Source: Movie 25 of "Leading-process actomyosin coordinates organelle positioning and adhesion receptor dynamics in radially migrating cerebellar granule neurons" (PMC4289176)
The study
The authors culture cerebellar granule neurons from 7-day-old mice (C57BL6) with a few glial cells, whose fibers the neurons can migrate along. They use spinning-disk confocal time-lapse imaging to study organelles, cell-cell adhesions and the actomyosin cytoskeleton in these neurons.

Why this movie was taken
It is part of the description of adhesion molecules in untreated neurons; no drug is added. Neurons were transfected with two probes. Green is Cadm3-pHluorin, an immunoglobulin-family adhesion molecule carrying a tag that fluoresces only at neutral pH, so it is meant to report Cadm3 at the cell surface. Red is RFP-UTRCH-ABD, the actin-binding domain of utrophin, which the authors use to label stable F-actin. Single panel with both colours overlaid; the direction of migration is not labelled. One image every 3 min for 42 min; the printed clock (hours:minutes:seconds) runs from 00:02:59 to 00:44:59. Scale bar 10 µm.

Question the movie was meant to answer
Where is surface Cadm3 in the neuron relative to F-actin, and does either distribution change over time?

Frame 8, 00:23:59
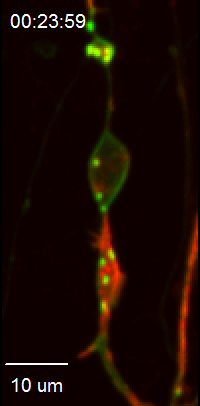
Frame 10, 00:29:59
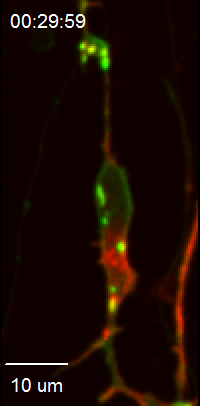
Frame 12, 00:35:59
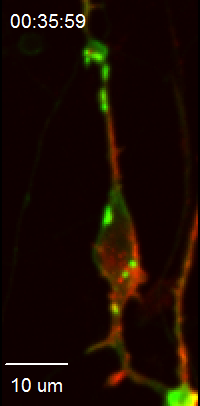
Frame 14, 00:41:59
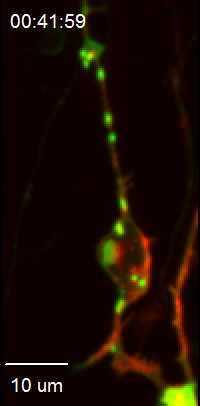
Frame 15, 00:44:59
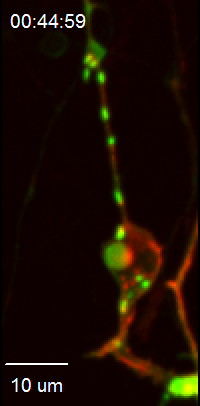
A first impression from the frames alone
A curled F-actin cup is replaced within 3 min by a filled, Cadm3-bearing round body backed by an F-actin cap. Seen: a hook-shaped protrusion with F-actin and Cadm3 projects at frame 13. At frame 14 an oval Cadm3 body sits at the same place. By frame 15 it is larger and nearly round, a little over 4 µm across, with F-actin concentrated only on its cell-body side. At frame 14 a dimmer Cadm3 margin seems to lie outside it, as if the body were inside a thinner membrane. Its signal is an even disc, not a ring. Known: macropinosomes form when actin ruffles close, and the pHluorin tag faces the lumen and dims as the lumen acidifies. Inference: a large macropinosome-like compartment, still neutral, may form just as the stroke ends and could remove excess soma membrane. The even fill is a problem for that reading, because a large vesicle with membrane-bound tag should look ring-like in a confocal section. A folded or face-on veil, a bleb filled with neutral ER carrying the probe, or a shed Cadm3 ectodomain in the lumen are real alternatives.

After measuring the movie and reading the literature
Round adhesion patch appears on neuron's cell body
In one neuron, near the end of a forward step, a 4 µm evenly filled patch of the adhesion protein Cadm3, with actin along one side, appeared between images taken 3 minutes apart; its even fill argues against a simple swallowed bubble, and a contact with another cell seen face-on is the likeliest but untested reading.

What could not be tested comes first: no z-sections, partner-cell label, fluid dye or surface quench exist for this movie, so whether the body is on the surface or inside is inferred.

What is seen is one body in one neuron. As the cell body advances, frame 13 shows a thin curled protrusion with actin on the left flank; frame 14 an 8 µm2 Cadm3 oval; frame 15 a nearly round 14 µm2 patch, 4.5 by 4.0 µm, with bright F-actin along its soma side. It is unsaturated, and a neighbouring process keeps its brightness. The hook turning into the patch was not seen, and the movie ends there.

The macropinosome reading fails in its simple form. Cadm3 is a membrane protein, and the soma in the same movie shows a rim brighter than its interior. The patch is flat from its centre to near its edge. A simulated hollow 4.2 µm sphere has a dark centre in every projection tried (at most 0.44 of the rim); a face-on disc or a solid ball is flat. The test therefore does not separate a plaque from a packed invagination or an ER-filled bleb.

Other cells favour a plaque. Evenly filled patches occur in 3 of 4 other image movies opened: an angular Cadm3 patch in Movie 31, a Cadm3 band in Movie 32 and a JAM-C teardrop in Movie 21. One of the three, in Movie 31, was watched enlarging in about two minutes where fibres cross, before drug by the printed panels, though it was near saturation at first. Published Cadm3 recovery of about 4 s allows a plaque to fill between frames. Soma green rose about 9% while spots and dim membrane fell, which is suggestive.

Several measurements go against this reading. No other cell has a round body, the actin cap is absent or weak in the JAM-C patch, and in Movie 27 a soma advances fully with only a small compact spot, so a link to the end of the stroke is unsupported. A dim margin outside the body at frame 14 is unexplained, and no partner is visible, although untransfected glia would not be.

The paper prints the body in Figure 8G without comment, shows filled patches in Figure 9 and describes larger soma plaques. What remains new is one rapid, round, actin-capped example. Receptor endocytosis in migrating neurons (PMC3062553) and macropinocytosis in cerebellar growth cones (PMC10565356) differ in place and scale. My conclusion is a face-on adhesion plaque, about 60%. The authors' own z-stacks could show whether it lies on the surface.

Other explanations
Bleb or bulge holding neutral Cadm3-rich ER or a compact membrane stack: 17%. For: even fill; red in bulge and body; frame 14 margin; actin at base. Against: at frame 14 green does not fill the bulge; needs abrupt influx; no ER marker. Packed macropinosome or invagination (folded membrane or shed ectodomain): 8%; passes the ring test, follows a curled actin protrusion and has an actin cap, but nothing shows it is sealed. Simple macropinosome with membrane-bound probe only: 5%. For: hook, cap, abrupt appearance. Against: every hollow-sphere simulation gives a dark centre; core two to three times the soma rim; no red hole. Engulfed or overlying debris or process from another transfected cell: 7%; a bright cell lies at the frame corner, but nothing is seen arriving. Artefact (saturation, gain, bleaching): 3%; excluded as far as tested.

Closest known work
Nearest: PMC4289176 (source, opened): same probe, same cells, soma plaques near F-actin, this body printed in 8G. What is left as new: one round plaque-like body appearing within 3 min with a one-sided F-actin cap, n=1. PMC3062553 (opened, passages): clathrin structures and adhesion proteins in the swelling ahead of the soma; same theme of receptor removal, but small structures, none seen at the cell rear by EM. PMC10565356 (opened, passages): Netrin-1-evoked macropinocytosis with dextran vesicles in cerebellar EGL growth cones; evoked, and in growth cones rather than soma. PMC8236918, PMC8590015 (search abstracts only): actin-linked macropinosome formation, not in migrating neurons. PMC3913574 (abstract only): assay for spreading of CADM1-expressing cells on CADM1-coated glass.

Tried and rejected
Simple macropinosome: hollow sphere and flattened shell simulated in single plane, maximum and sum projections, none flat. Saturation, gain, bleaching. Filled-body search with a near-white mask missed the bodies in the grey movies and was redone without the mask. Frame 15 sector profile: mask merged with a neighbouring spot, discarded. Green totals: region grows with the frame and display scaling is unknown, kept as suggestive. Link to stroke end: not supported by Movie 27. Movie 26 plot does not resolve the body.

